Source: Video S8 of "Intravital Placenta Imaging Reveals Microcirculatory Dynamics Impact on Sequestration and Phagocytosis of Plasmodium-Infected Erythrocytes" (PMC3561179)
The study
The authors use two-photon microscopy in living, anaesthetised pregnant mice to look at the placental labyrinth, where maternal blood runs through spaces lined by fetal-derived trophoblast, during infection with the malaria parasite Plasmodium berghei ANKA.

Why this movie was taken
It is one of several close-up recordings of infected erythrocytes and placental tissue. A BALB/c female mated to an actin-CFP C57Bl/6 male was infected at gestational day 13 with GFP-expressing parasites and imaged at day 18, five days later. Blue is CFP in fetal-derived placental tissue; green is GFP in infected erythrocytes. No blood-fluid dye is listed for this movie. In similar movies the authors label black areas as maternal blood space; fetal erythrocytes also lack CFP, so not every dark area need be maternal. White arrows were added by the authors to point to infected cells. Single panel, single focal plane, 1.8 s per image; printed clock 0.00 to 4.47 min; playback 10 frames/s. Scale bar 20 µm.

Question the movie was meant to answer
How do infected erythrocytes behave over time in relation to the placental tissue around them?

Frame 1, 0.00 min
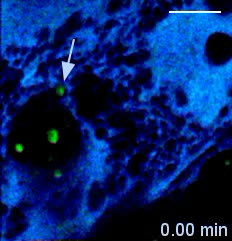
The mouse labyrinth is an exchange organ in which maternal blood runs through sinusoids lined by fetal trophoblast rather than maternal endothelium (PMC5834536). Oxygen and nutrients cross the trophoblast layers to reach fetal capillaries, so a maternal erythrocyte touches fetal-derived cells directly. Here CFP marks that fetal-derived tissue, while GFP reports the parasite inside its host erythrocyte, whose own outline is unseen.

The experiment asks whether infected cells keep flowing, stay against the trophoblast, or are taken into it. In other work, *P. berghei*-infected erythrocytes accumulate in the placenta and trophoblast can engulf them, while specific adhesion to the trophoblast is still a hypothesis (PMC4077027).

Five days into infection, parasites are present in and around a rounded, CFP-free space nearly 30 µm across, probably a maternal sinusoid. Two brightly GFP-positive cells lie within it. The arrowed cell sits at its upper border, where CFP-positive tissue partly surrounds it, and another lies over dim CFP at the lower border. A fainter one occupies the large dark space beyond the tissue edge. The surrounding tissue is a sponge of small CFP-free gaps beside broad, CFP-rich areas; those gaps could be maternal channels, fetal vessels or vacuoles.

One optical plane at one instant cannot separate adhesion from passing contact, or internalisation from overlap in depth. Whether the arrowed cell holds its position will be the first test.

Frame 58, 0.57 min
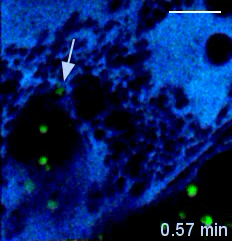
Maternal blood is moving through the rounded space, slowly, while the arrowed infected cell stays put. Over about 34 s, a succession of GFP-positive cells enters from the upper part of the lumen, several of them beside the wall nearest the central tissue, and drifts across it toward the lower border. Where positions can be followed, they move at roughly 0.8–2 µm/s, and not equally: one bright cell covers 14 µm at about 0.8 µm/s while another crosses at about 2 µm/s. Their arrival supports the maternal-sinusoid reading, and different infected cells also appear in the large space beyond the tissue edge.

The cells continue past the apparent lower wall, where their GFP dims and overlaps CFP. They are probably flowing beneath a sloping trophoblast wall, so the earlier cell there was likely a passer-by too, and overlap alone does not mean uptake.

The arrowed cell remains in its niche at the upper border, fainter but not displaced. It passes the first test: brief contact is now unlikely. Adhesion, trapping in a recess or prior internalisation all remain possible.

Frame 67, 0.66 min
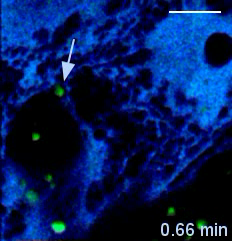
Maternal blood keeps creeping past while the arrowed infected erythrocyte stays fixed, so the two behaviours occur within a few micrometres of each other. Over about 5 s, the cell in mid-lumen drifts about 4 µm (0.8 µm/s), while one in the large outer space covers about 11 µm (2 µm/s). Both are very slow for blood, and the difference suggests local flow varies between or within spaces.

Near the lower wall, one infected cell brightens sharply as it travels about 9 µm over CFP-positive tissue. It is probably moving into the optical plane, which supports passage along a sloping channel rather than uptake.

The arrowed cell does not measurably move, and its GFP recovers. Its earlier fading was therefore probably a depth effect, since the surrounding trophoblast pattern also changes as the lumen edge sharpens, and not parasite destruction. The cell still sits in its border niche, consistent with adhesion, trapping or earlier internalisation.

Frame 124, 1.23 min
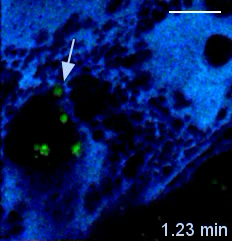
The sinusoid keeps turning over its infected cells while the arrowed one stays in its niche. The cell in mid-lumen at 0.66 min drifts at about 0.7–1 µm/s to the lower border, touches CFP-positive tissue there and is gone within seconds. The cells over the lower tissue also clear, with no GFP left behind. This strengthens transit over uptake at that site. Meanwhile a small group runs down the side of the lumen nearest the central tissue at about 2 µm/s, two to three times faster than the mid-lumen cell, so separate streams within one sinusoid differ in speed.

After a lull near 0.9 min, a fresh group arrives. Its first cell appears beside the wall nearest the central tissue at 0.93 min and drifts into mid-lumen at about 0.8 µm/s, where its GFP becomes multi-lobed; this could be several parasites in one erythrocyte or neighbouring cells. By 1.23 min two more cells lie along that wall. They may be adhering or merely passing. Infected cells also become sparse in the outer space, so their supply looks uneven.

The arrowed cell moves less than 1 µm and its GFP only flickers. Its retention is local, not stagnation of the whole space, but adhesion, trapping and internalisation remain unresolved.

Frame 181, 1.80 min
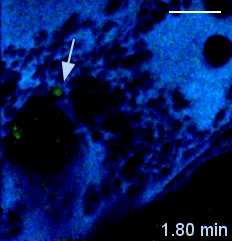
The sinusoid flushes out its fresh batch of infected erythrocytes, leaving the arrowed one as the only constant. The two cells along the wall nearest the central tissue were passing, not adhering. The lower one leaves at about 2 µm/s over CFP-positive tissue, while the upper one speeds up from about 0.8 to 1.3 µm/s and is lost near the lower border, both heading for the same outflow.

The multi-lobed GFP travels together and briefly appears as a ring about 4 µm across, favouring one infected cell, perhaps with parasite cytoplasm around a vacuole.

A fainter, lobed cell instead drifts from below the niche to the opposite wall, mostly below 1 µm/s, so streamlines probably fan out from an inlet nearby. In the dark compartment beside the niche, a small GFP spot appears at the upper edge at 1.44 min, stays within about 1 µm for some 16 s and is gone by 1.74 min. It is probably an infected cell or fragment that paused there, hinting that this compartment also carries maternal blood, though no flow through it is seen.

By 1.80 min the outer space is also almost clear. The arrowed cell remains within about 1 µm, making a purely flow-balanced position unlikely, but adhesion, trapping and internalisation remain unresolved.

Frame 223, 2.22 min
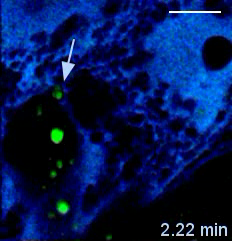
Maternal blood brings another batch of infected erythrocytes through the sinusoid while the arrowed one stays in its niche. One very bright cell, with GFP about 5 µm across and so probably carrying a late-stage parasite or gametocyte, appears beside the wall nearest the central tissue at 1.89 min. It crosses the lower border and remains visible over dim CFP, again passage rather than uptake. Its in-plane speed falls from about 1.7 to 1.1–1.3 µm/s; it may be descending, or the channel widening. Smaller cells follow it, and at 2.13–2.16 min a second, equally bright cell appears at the same stretch of wall and moves into mid-lumen, so infected cells repeatedly enter this plane there.

The lobed cell at the opposite wall creeps at about 0.4–0.7 µm/s and then is lost, probably slowed by near-wall flow rather than firmly attached. The outer space also receives a burst near 1.86 min, then mostly single cells.

The arrowed cell shifts under 1 µm, roughly with the surrounding trophoblast. That fits retention by the tissue. A second GFP lobe above it becomes clear at 2.22 min, just as the surrounding trophoblast pattern changes, so it probably lies at a slightly different depth; it does not show whether the cell is adherent, trapped or internalised.

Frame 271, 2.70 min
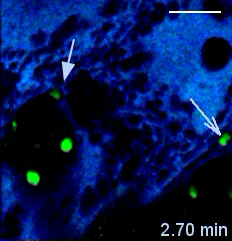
A second infected erythrocyte is now being held by the tissue, while maternal blood still moves through the sinusoid. The new cell, marked by an open arrow, is absent at 2.22 min and present at 2.25 min in a narrow CFP-free cleft along the tissue margin. Over about 5 s it brightens, becomes two-lobed and shifts by about 1 µm, then moves less than 1 µm to 2.70 min, while other infected cells pass through the outer space. It probably lodged or adhered there. The optical section shifts slightly at this moment, but closely similar sections earlier showed the cleft empty, so a resident cell merely coming into view is less likely. Its two lobes may be several parasites or two touching cells.

In the lumen, the bright mid-lumen cell veers toward the lower part of the opposite wall, slowing from about 1 to 0.4 µm/s; another leaves below at about 1 µm/s. A new bright cell appears beside the wall nearest the central tissue at 2.64 min. A fainter cell from below the first niche repeats the slow path to the opposite wall, at about 0.4 µm/s, which strengthens the fanning-flow reading.

The first arrowed cell remains, now a dim oval along the border, shifting with the surrounding trophoblast. Neither retained cell is shown to be internalised.

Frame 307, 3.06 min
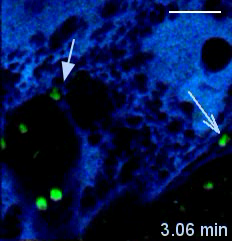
Maternal flow carries even the slowed cell onward, while both arrowed infected erythrocytes stay put. The two bright lumen cells converge, their separation shrinking from about 17 to 6 µm. The one that had veered toward the opposite wall creeps back toward the lower border at about 0.5 µm/s, so it was not captured. The other goes from about 0.5 to 1.3, then 0.8 µm/s. They probably follow streamlines into one outlet, and both now overlap dim CFP.

A fainter cell inches along the opposite wall at about 0.4 µm/s, and near it a new cell brightens from 3.03 min with little sideways movement, probably rising from another depth. Another infected cell, dim over the outer tissue margin, brightens as it emerges toward the large space, again favouring overlap in depth over uptake.

The first arrowed cell has now held for over 3 min and the cleft cell for about 49 s, both shifting under 1 µm. The cleft cell's persistence strengthens local retention, but adhesion, trapping and internalisation remain unresolved. The second GFP lobe above the first cell is clearer, possibly another parasite or a neighbouring infected cell.

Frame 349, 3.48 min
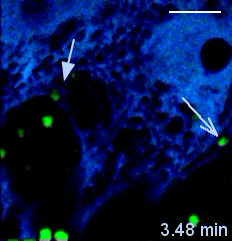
Maternal flow through the sinusoid has slowed but not stopped, and both arrowed infected erythrocytes stay put. The two bright cells draw level and move over dim CFP side by side, about 6 µm apart, at only 0.3–0.8 µm/s, reaching the edge of the view by 3.48 min. That supports one shared outflow channel, though without acceleration. In the outer space, a cell that can probably be followed travels at 2.5–3 µm/s, so the slowdown is local.

The cell that rose into view near the opposite wall now creeps at under 0.1 µm/s. It could be in a near-wall layer just out of plane or weakly attached; its fading by 3.48 min does not decide.

Below the first niche, GFP appears faintly at 3.36 min and is bright within about 4 s with little sideways movement. If this is one cell, it is probably rising into the plane, which fits an inlet from depth.

The first arrowed cell dims, and the cleft cell has now held for about 74 s, both shifting under 1 µm. Their retention outlasts the turnover around them, but internalisation is still not shown. From about 3.3 min a faint GFP spot also recurs in one place at the edge of the dark compartment beside the first niche, perhaps another retained parasite.

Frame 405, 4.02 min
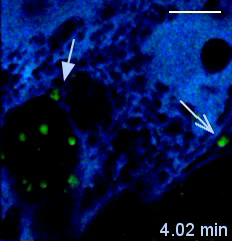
Maternal flow has nearly stalled in part of the sinusoid, so even unanchored infected erythrocytes now linger while both arrowed cells stay put. The bright cell below the first niche moves only about 3 µm in 32 s (0.1 µm/s), with no visible wall contact in this plane. The one nearer the opposite wall creeps about 2 µm; its GFP recovers by 3.57 min and later dims again, so its fading is probably drift in depth rather than loss, and wall attachment is not needed to explain its slowness.

Flow persists elsewhere. The side-by-side pair leaves, and fainter cells descend at roughly 0.2–0.3 µm/s. One entering along the wall nearest the central tissue slows from about 1.1 to 0.4 µm/s, and another behind it from about 0.3 to 0.15 µm/s. Infected cells still come and go in the outer space, so supply or outflow resistance has probably changed locally.

The first cell has held for 4 min, the cleft cell for about 106 s. Their earlier persistence during faster flow is stronger evidence of retention than this sluggish interval; internalisation remains unshown.

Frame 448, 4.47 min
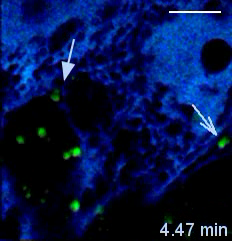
Maternal flow stays nearly stalled in part of the sinusoid to the end of the movie, while both arrowed infected erythrocytes hold. The two free cells in the upper lumen creep only 1–1.5 µm in 27 s (about 0.05 µm/s), but cells along the wall nearest the central tissue still descend at 0.2–0.5 µm/s, so a slow stream persists there.

A new infected cell joins this stream. Its GFP appears faintly over wall trophoblast at about 4.2 min, then brightens as it moves into the lumen beside a neighbour. It was probably arriving from another depth, again showing that overlap is not uptake. Another dim cell apparently passes along the outer margin at about 1.3 µm/s.

The first cell has held for about 4.5 min and the cleft cell for about 133 s, both shifting under 0.5 µm here. The movie therefore shows local retention beside trophoblast amid passing cells, not its mechanism or any selectivity. A faint, recurring GFP patch at the edge of the broad CFP-rich tissue near the cleft could be internalised parasite material or a cell out of plane; one plane cannot decide.

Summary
Maternal blood in the labyrinth touches fetal-derived trophoblast directly, so infected erythrocytes can pass, lodge against or be taken up by it. Here a probable maternal sinusoid shows flow and retention side by side. From 0.00 to 2.22 min, successive infected cells cross the lumen, mostly at about 0.4–2.2 µm/s, in streams of different speed. Many continue over CFP-positive tissue without staying there, probably along a sloping channel. The arrowed cell keeps its niche in the upper border. At 2.25 min a second infected cell appears in a narrow cleft at the outer tissue margin. The optical section shifts at that moment, but similar sections earlier showed the cleft empty, so it probably lodged there. From about 3 min flow weakens in part of the sinusoid, and two free cells creep at about 0.05 µm/s by the end, while others still descend along one wall and cells move in the outer space. Both arrowed cells hold to 4.47 min, shifting by about a micrometre or less between notes, largely with the surrounding tissue.

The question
The movie answers this partly. It shows clearly that most infected cells pass while a few stay beside fetal tissue. The first arrowed cell remains at 0.00, 1.23, 2.22, 3.48 and 4.47 min, although the lumen's other infected cells are replaced; the cleft cell is present from 2.25 to 4.47 min. Retention during the faster early flow argues against general stagnation. Even that flow is slow, however, and in another recording from this study the arrowed stationary cells also lie in a low-flow space. Mechanism is not shown: adhesion, trapping in a recess and earlier internalisation all fit, and no uptake event is seen. One plane, no blood dye and unseen erythrocyte membranes limit the reading, and cells too fast to follow at 1.8 s per image are undercounted. Uninfected cells are invisible, so infection-specific retention is also untested.

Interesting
1. Flow weakens locally while the dark lumen looks larger below (0.00 versus 3.48 min). Upstream supply may have fallen, outflow resistance risen, or the channel widened; another recording from this study shows labyrinth spaces appearing to close and open over minutes. I am confident that the tracked cells slow, but not of widening, because the optical section through the tissue shifts, most clearly near 2.2 min. Fast z-stacks with labelled plasma and erythrocytes, alongside maternal blood pressure, would test this.

2. A faint GFP patch lies at the edge of the broad CFP-rich tissue near the cleft at 2.25–2.31 min and again, intermittently, from about 3.4 min to the end. It first becomes clear with the shift in optical section. It could be phagocytosed parasite material or a cell above or below. Confidence in uptake is low. Z-stacks, then electron microscopy or lysosomal staining of the same site, would decide.

3. A small GFP spot stays fixed for about 16 s at the upper edge of the dark compartment beside the first niche (1.44–1.71 min), and a fainter one recurs a few micrometres away, in one place, from about 3.3 min to the end. The later one may be a third retained parasite. Confidence is low to moderate. Continuous three-dimensional tracking with a maternal plasma dye would show whether it stays and whether that compartment carries maternal blood.

